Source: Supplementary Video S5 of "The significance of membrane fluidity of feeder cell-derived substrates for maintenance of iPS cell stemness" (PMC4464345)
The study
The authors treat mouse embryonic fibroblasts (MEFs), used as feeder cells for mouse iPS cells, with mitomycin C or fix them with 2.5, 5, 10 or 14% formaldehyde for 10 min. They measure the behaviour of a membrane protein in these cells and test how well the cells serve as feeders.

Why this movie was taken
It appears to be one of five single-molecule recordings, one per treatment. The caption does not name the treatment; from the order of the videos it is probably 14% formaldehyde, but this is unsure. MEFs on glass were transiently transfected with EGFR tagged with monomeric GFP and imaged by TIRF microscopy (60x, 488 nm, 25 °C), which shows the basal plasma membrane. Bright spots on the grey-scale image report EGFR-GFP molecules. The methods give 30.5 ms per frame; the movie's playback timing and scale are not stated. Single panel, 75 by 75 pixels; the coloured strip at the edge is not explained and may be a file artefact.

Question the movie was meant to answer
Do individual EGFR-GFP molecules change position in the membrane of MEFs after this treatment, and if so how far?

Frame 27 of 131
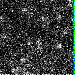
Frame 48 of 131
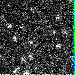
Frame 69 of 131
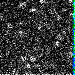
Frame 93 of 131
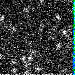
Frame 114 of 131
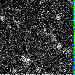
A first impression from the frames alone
A slow, out-and-back receptor beside a fixed one: a possible intermediate mobility class that the notes missed. Seen: the outer member of the pair keeps its place. The inner one lies about 1.5 spot widths from it near frame 41, over two by frames 56-71, then comes closer in small steps (frames 79, 93, 101, 105) until the two blur together by 108-114. In the kymograph, the mid-line band is lit early, largely dark around frames 60-90, and lit again at about 90-113, as expected if the receptor left the line sideways and came back. Inference: about 1.5 spot widths in some 1.4 s is slower than the gliding receptors and more than the anchored ones move. This weakens my statement that tethering is all or none, and Note 8's reading of a short shift or a third receptor. EGFR might be crosslinked to a partner that itself moves, to a flexible tether, or to a larger slow complex. Several blinking molecules in a row could imitate it.

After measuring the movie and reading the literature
One receptor shifts about beside a fixed one
Beside a receptor that stays put, a second bright spot moves a few pixels away and comes back, mostly in two quick shifts, but this one spot could equally be a single loosely held receptor or several receptors lighting up in turn.

What came out against the reading first. The first reader said that fixed positions lit in turn would refute a slow receptor. That case cannot be excluded here. Models in which fixed sites mix freely lose to a free position (BIC 71, 112 and 181 for 2, 3 and 4 sites), but if just one of three sites is lit at a time the answer runs from +57 to -76 depending on whether the site labels are counted as parameters. The movie-wide fit for a third mobility class was not run.

What is seen, in one spot of one movie: the outer receptor stays within about 1-1.5 px, while the inner spot moves from 5.5 px away (frames 37-44) to about 9 px (61-80) and ends at 4.2 px (97-116), with errors of 0.2-0.3 px. A kymograph shows it, and a static neighbour rules out drift.

The manner differs from the description. The inner spot drifts slowly between frames 60 and 96, but the two main displacements, near 46 and 96-97, each take about three frames. None of 200 simulated uniform slow walks made a jump as large as 3.3 px between bins; the observed one is 3.4 px. Dimming accompanies both big shifts, yet two of the four dips have no big shift, so dimming does not settle between a hop and a hand-over.

Two readings remain about equally likely: one loosely held receptor that hops, or two to four receptors in turn. The effective step of 0.4-0.5 px per frame exceeds the 0.15-0.2 of most well-fitted fixed spots, but the estimator failed on several spots, and fast jumps inflate it. Tether, partner and complex are untested.

Counting long tracks with a linker that recovers this spot, 7 of 13 here exceed 2.2 px, against 2 of 20, 0 of 10, 0 of 13 and 2 of 3 in S1 to S4. With tighter linking it is 1 of 10 here and 2 of 19 in S1. Wide linking may join molecules, so no class is claimed. Image correlation puts this movie between S4 and S1-S3, which fits 2.5% formaldehyde in Fig. 2 better than 14% (inference).

The paper's Fig. 1b already draws confined tracks with escapes, confined EGFR is known in living cells, and receptors mobile after formaldehyde are known. What is left is one ambiguous example. Single-step bleaching and calibrated raw data would decide.

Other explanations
1) Relay: two to four molecules at about (27.2,59), (30,57.8) and (30.7,57), lit or arriving in turn: about 45%. For: one-of-3-sites model not rejected; quick shifts; dimming at both of the two big shifts; brightness variation (fixed-site amplitudes 150-210 in frames 48-55); dark periods before and after. Against: mixed fixed-site models lose; two of four dips come without a big shift. 2) Mobile molecule arriving from above near frame 46 and stopping: a variant of 1, suggested by the y-t kymograph. 3) Uniformly slow walker, the first reader's picture: under 5% (0 of 200; chosen after seeing the jump). 4) Drift: rejected by static neighbours. 5) Noise or cross-talk: under 5%, S/N 6-13 in bins of frames 37-114. 6) Vesicle or pit: cannot be tested with one colour.

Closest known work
PMC4648588 (opened at passages), the nearest: single EGFR in living MCF7 cells switches among free, confined and immobile states lasting about 0.5-1 s. Same: EGFR, a confined intermediate state. Differs: live cells, many tracks. PMC5051640 (opened at passages): LYVE-1, CD31 and CD44 keep 40 to over 70% mobile after 1% PFA alone, by FRAP. Same: incomplete fixation; differs: other receptors, bulk method. PMC10022678 and PMC5500227 (abstract only): three diffusion states; actin-fence confinement. PMC4464345 is the source. Left as new: at most one out-and-back spot in a probably fixed cell.

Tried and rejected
Rejected: drift; repeated frames; uniformly slow small-step motion for the whole path (0 of 200). Withdrawn: my earlier statement that fixed sites are rejected, because the one-at-a-time version is undecided; and '0 of 4 other movies', because the tracker then used missed this feature (a check against). Weak: the random-walk estimator hit its upper limit on several spots, fixed ones at (32,9) and (9,26) included, and gave 0.4 for other1 (11,39) and for the outer spot. 14% FA is doubtful. Not run: three-state fit over all tracks, single-step bleaching counts; 17% of pixels are clipped to 0-1.

